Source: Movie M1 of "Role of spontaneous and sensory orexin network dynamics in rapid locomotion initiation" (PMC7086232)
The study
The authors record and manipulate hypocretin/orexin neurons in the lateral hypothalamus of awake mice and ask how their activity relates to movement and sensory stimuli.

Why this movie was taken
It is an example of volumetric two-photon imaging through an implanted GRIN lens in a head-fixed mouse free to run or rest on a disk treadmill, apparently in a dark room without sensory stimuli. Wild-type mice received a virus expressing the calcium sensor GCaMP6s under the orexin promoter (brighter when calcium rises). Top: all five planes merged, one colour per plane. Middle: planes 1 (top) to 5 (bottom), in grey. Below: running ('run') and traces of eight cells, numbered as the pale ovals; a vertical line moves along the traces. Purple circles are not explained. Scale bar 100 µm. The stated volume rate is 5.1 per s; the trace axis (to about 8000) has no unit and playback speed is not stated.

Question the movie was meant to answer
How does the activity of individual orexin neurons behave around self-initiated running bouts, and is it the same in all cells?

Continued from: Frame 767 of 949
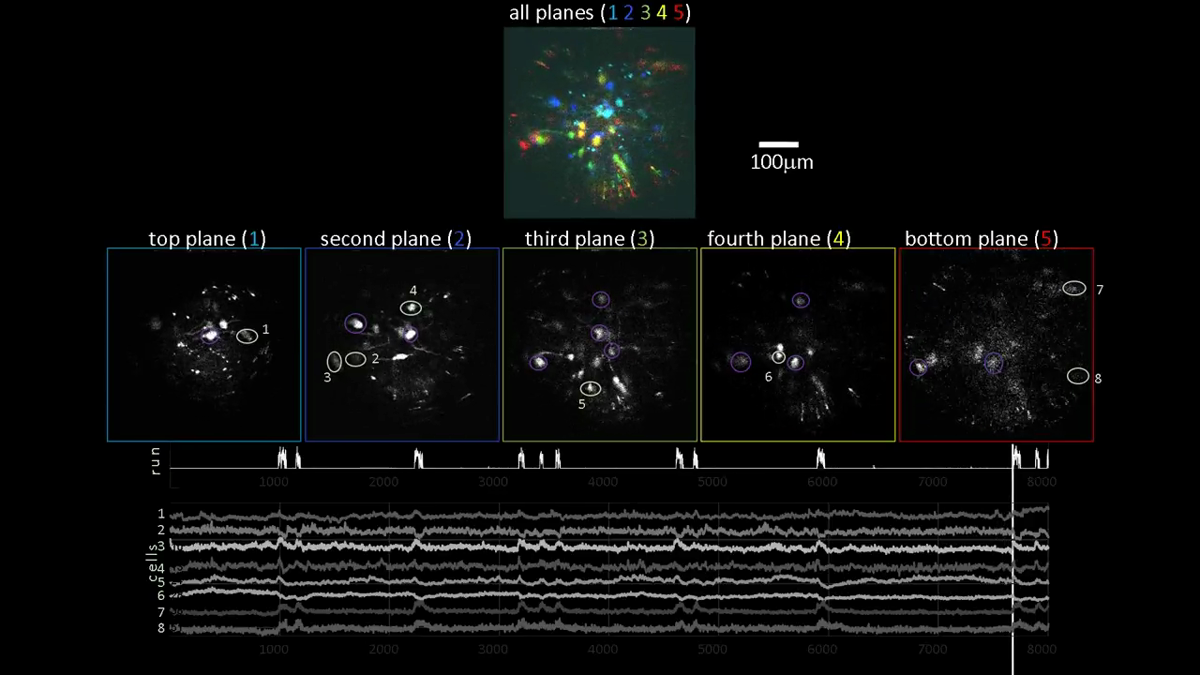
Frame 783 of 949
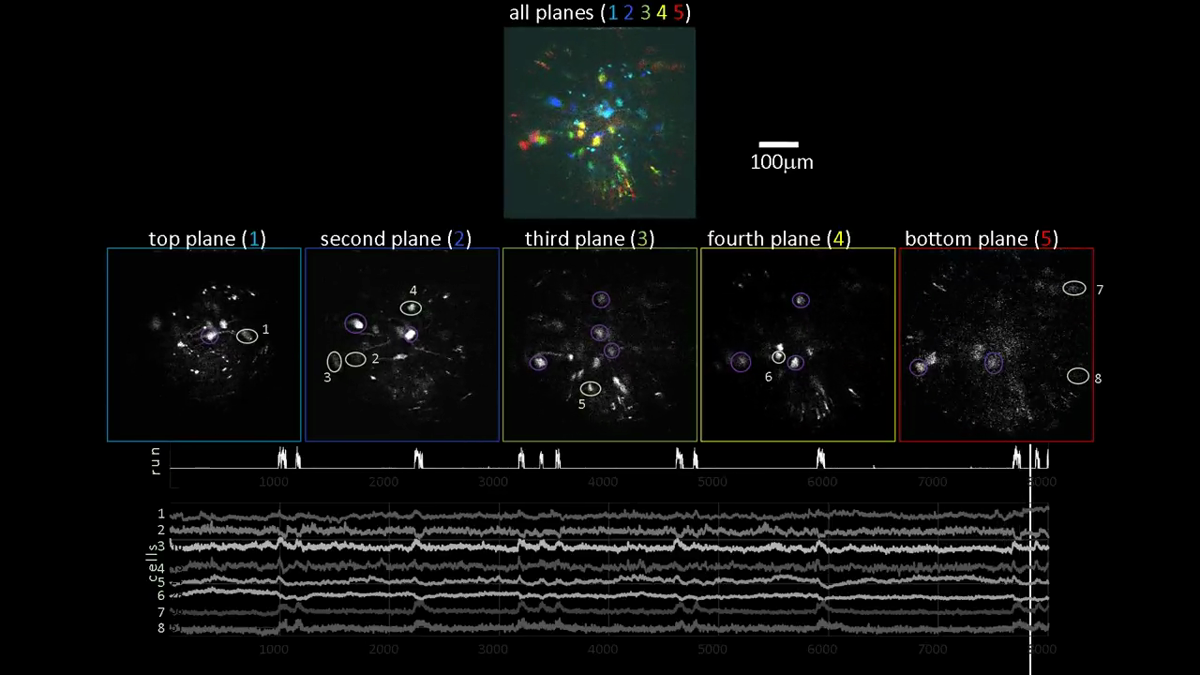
The mouse finishes the run and is now paused before another bout, and its run-activated orexin neurons have switched on and largely off again. Cells 3, 7 and 8 rise with the bout and sink soon after it. Soma 7 doubles in brightness early on, then fades. All this takes about half a minute if the axis counts volumes, so their drive again seems tied to running, with calcium clearance adding a short tail.

Cell 2 drops sharply during the run and regains most of its level within about 10 s of its end, as in earlier bouts, so it behaves as a cell inhibited only while the mouse moves. Cell 6 also falls, by roughly three quarters of its drop in the first bout, and recovers only partly. Cell 5 peaks at onset and then sinks below its pre-run level.

Cell 1 departs from earlier bouts: it rises and stays raised after the run. Its firing may have shifted with arousal, but a lasting change in brain position could do the same.

The second-plane structure that appeared at onset has faded, along with its process. That favours brief brain movement over sustained recruitment.

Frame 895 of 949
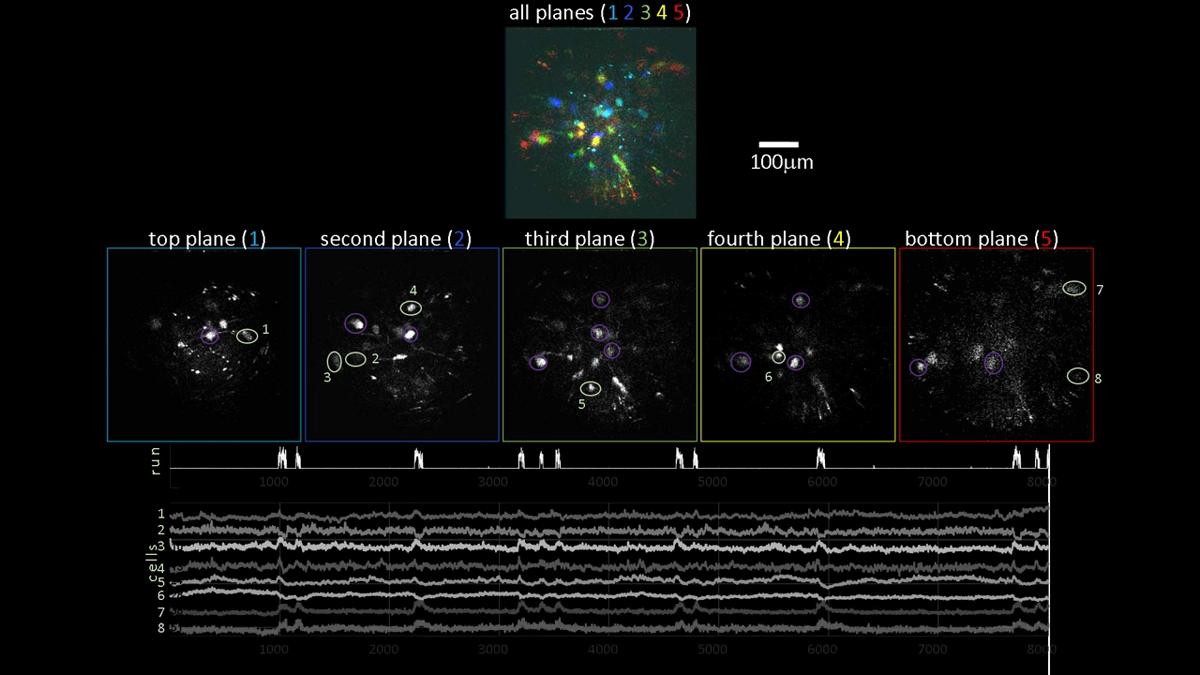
The mouse makes another short run from about 7880 to 7910, pauses and is starting a third as the recording ends, and its orexin neurons divide once more. Cells 3, 7 and 8 rise with the short run and sink in the pause, so their drive still re-engages with closely spaced bouts; soma 7 is clearly brightening again in the last seconds, as the third run begins. Cells 4 and 5 peak at the short run. Cell 2 dips with it, recovers and is falling again as the third run starts. Cell 6 stays low. Cell 1 climbs further, which could be slow arousal-linked firing or a shift in brain position.

The time line has reached the end and the images are held, so their constancy says nothing about steady calcium. Across the movie, running repeatedly excites some orexin neurons while suppressing others, probably through different inputs, though eight chosen cells cannot give the proportions.

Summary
Orexin neurons fire tonically in awake animals, and calcium entering with their spikes is reported by GCaMP6s. Here the mouse alternates long rests with twelve runs, the last cut off: near 980–1180 (two), 2220–2290, 3160–3550 (three), 4600–4800 (two), 5880–5950 and 7670–8000 (three) on the trace axis (about 26 minutes in all, if it counts volumes). At rest, cells 7 and 8 stay near baseline, while 5 and 6 keep raised or slowly drifting calcium. With running, cells 3, 7 and 8 rise and then sink, usually within seconds, even in closely spaced bouts. Cells 2 and 6 fall at every completed run: 2 recovers almost at once, 6 reaches its low near the end of the run and recovers over tens of seconds. Cell 5 usually peaks briefly at onset and then drops, most deeply around 5900–6000. Cell 4 peaks at many onsets, but with variable size and also at rest. Probably, different balances of excitation and inhibition reach intermingled orexin neurons, so running redistributes their activity rather than raising it uniformly.

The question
Orexin neurons do not all behave alike around self-initiated runs. Cells 3, 7 and 8 are repeatedly run-activated, 2 and 6 are run-suppressed, 5 is usually biphasic, 4 is variable and 1 is inconsistent. Circled somata without traces agree: one in the second plane dims at the runs, and the uppermost in the third plane brightens at most of them. The movie answers this clearly for diversity among the chosen cells, and only partly for the population. The best evidence is the traces as the time line passes the bouts (frames 107, 251, 343, 501 and 607), against quiet rests (209, 651, 707); soma 7 shows it well in the images too. In other mice, individual orexin neurons also correlate positively or negatively with pupil size, a measure of arousal [PMC10322704]. The movie does not settle whether calcium changes precede movement, how common each type is, or whether activity causes running. Brain movement could exaggerate onset peaks, and movement in depth cannot be excluded, but it less easily explains opposite changes within one plane or changes that outlast the run.

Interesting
1. Cells leave the running state at different speeds. Cell 2 regains half its loss in about 4–7 s from its low, cell 6 usually in about 5–14 s, and after the 5900 run cell 5 needs a time constant near 40 s; cell 8 stays raised for about half a minute after that same run. Lingering inhibition or excitation, or slow return of pacemaking, could cause this. I am fairly sure of the slow recovery, unsure of its cause. Test: image with a calcium-independent reference, then block local GABA or serotonin receptors.

2. Cell 5 rises and falls during rest (around 300–600, 4050–4500 and 5450–5700) without recruiting 7 or 8. Cell 6 moves closely with it around 4050–4500 but not after 6200, so they may share an input that is not always active. It may follow an internal state such as arousal. Moderately sure, since focus drift could contribute. Test: record pupil, EEG and whisking alongside, with a red structural marker.

3. Cell 6's dip follows the length of the run: runs of about 14 s give the deepest dips, including the late ones near 5900 and 7700, and runs of 7–9 s the shallowest. Inhibition may build up as running continues. The longer runs also tended to follow longer rests, so the two causes cannot be separated here. Moderate confidence, from one cell and eleven runs. Test: motorised bouts of set length after set rests, tracking many suppressed neurons with a reference dye.

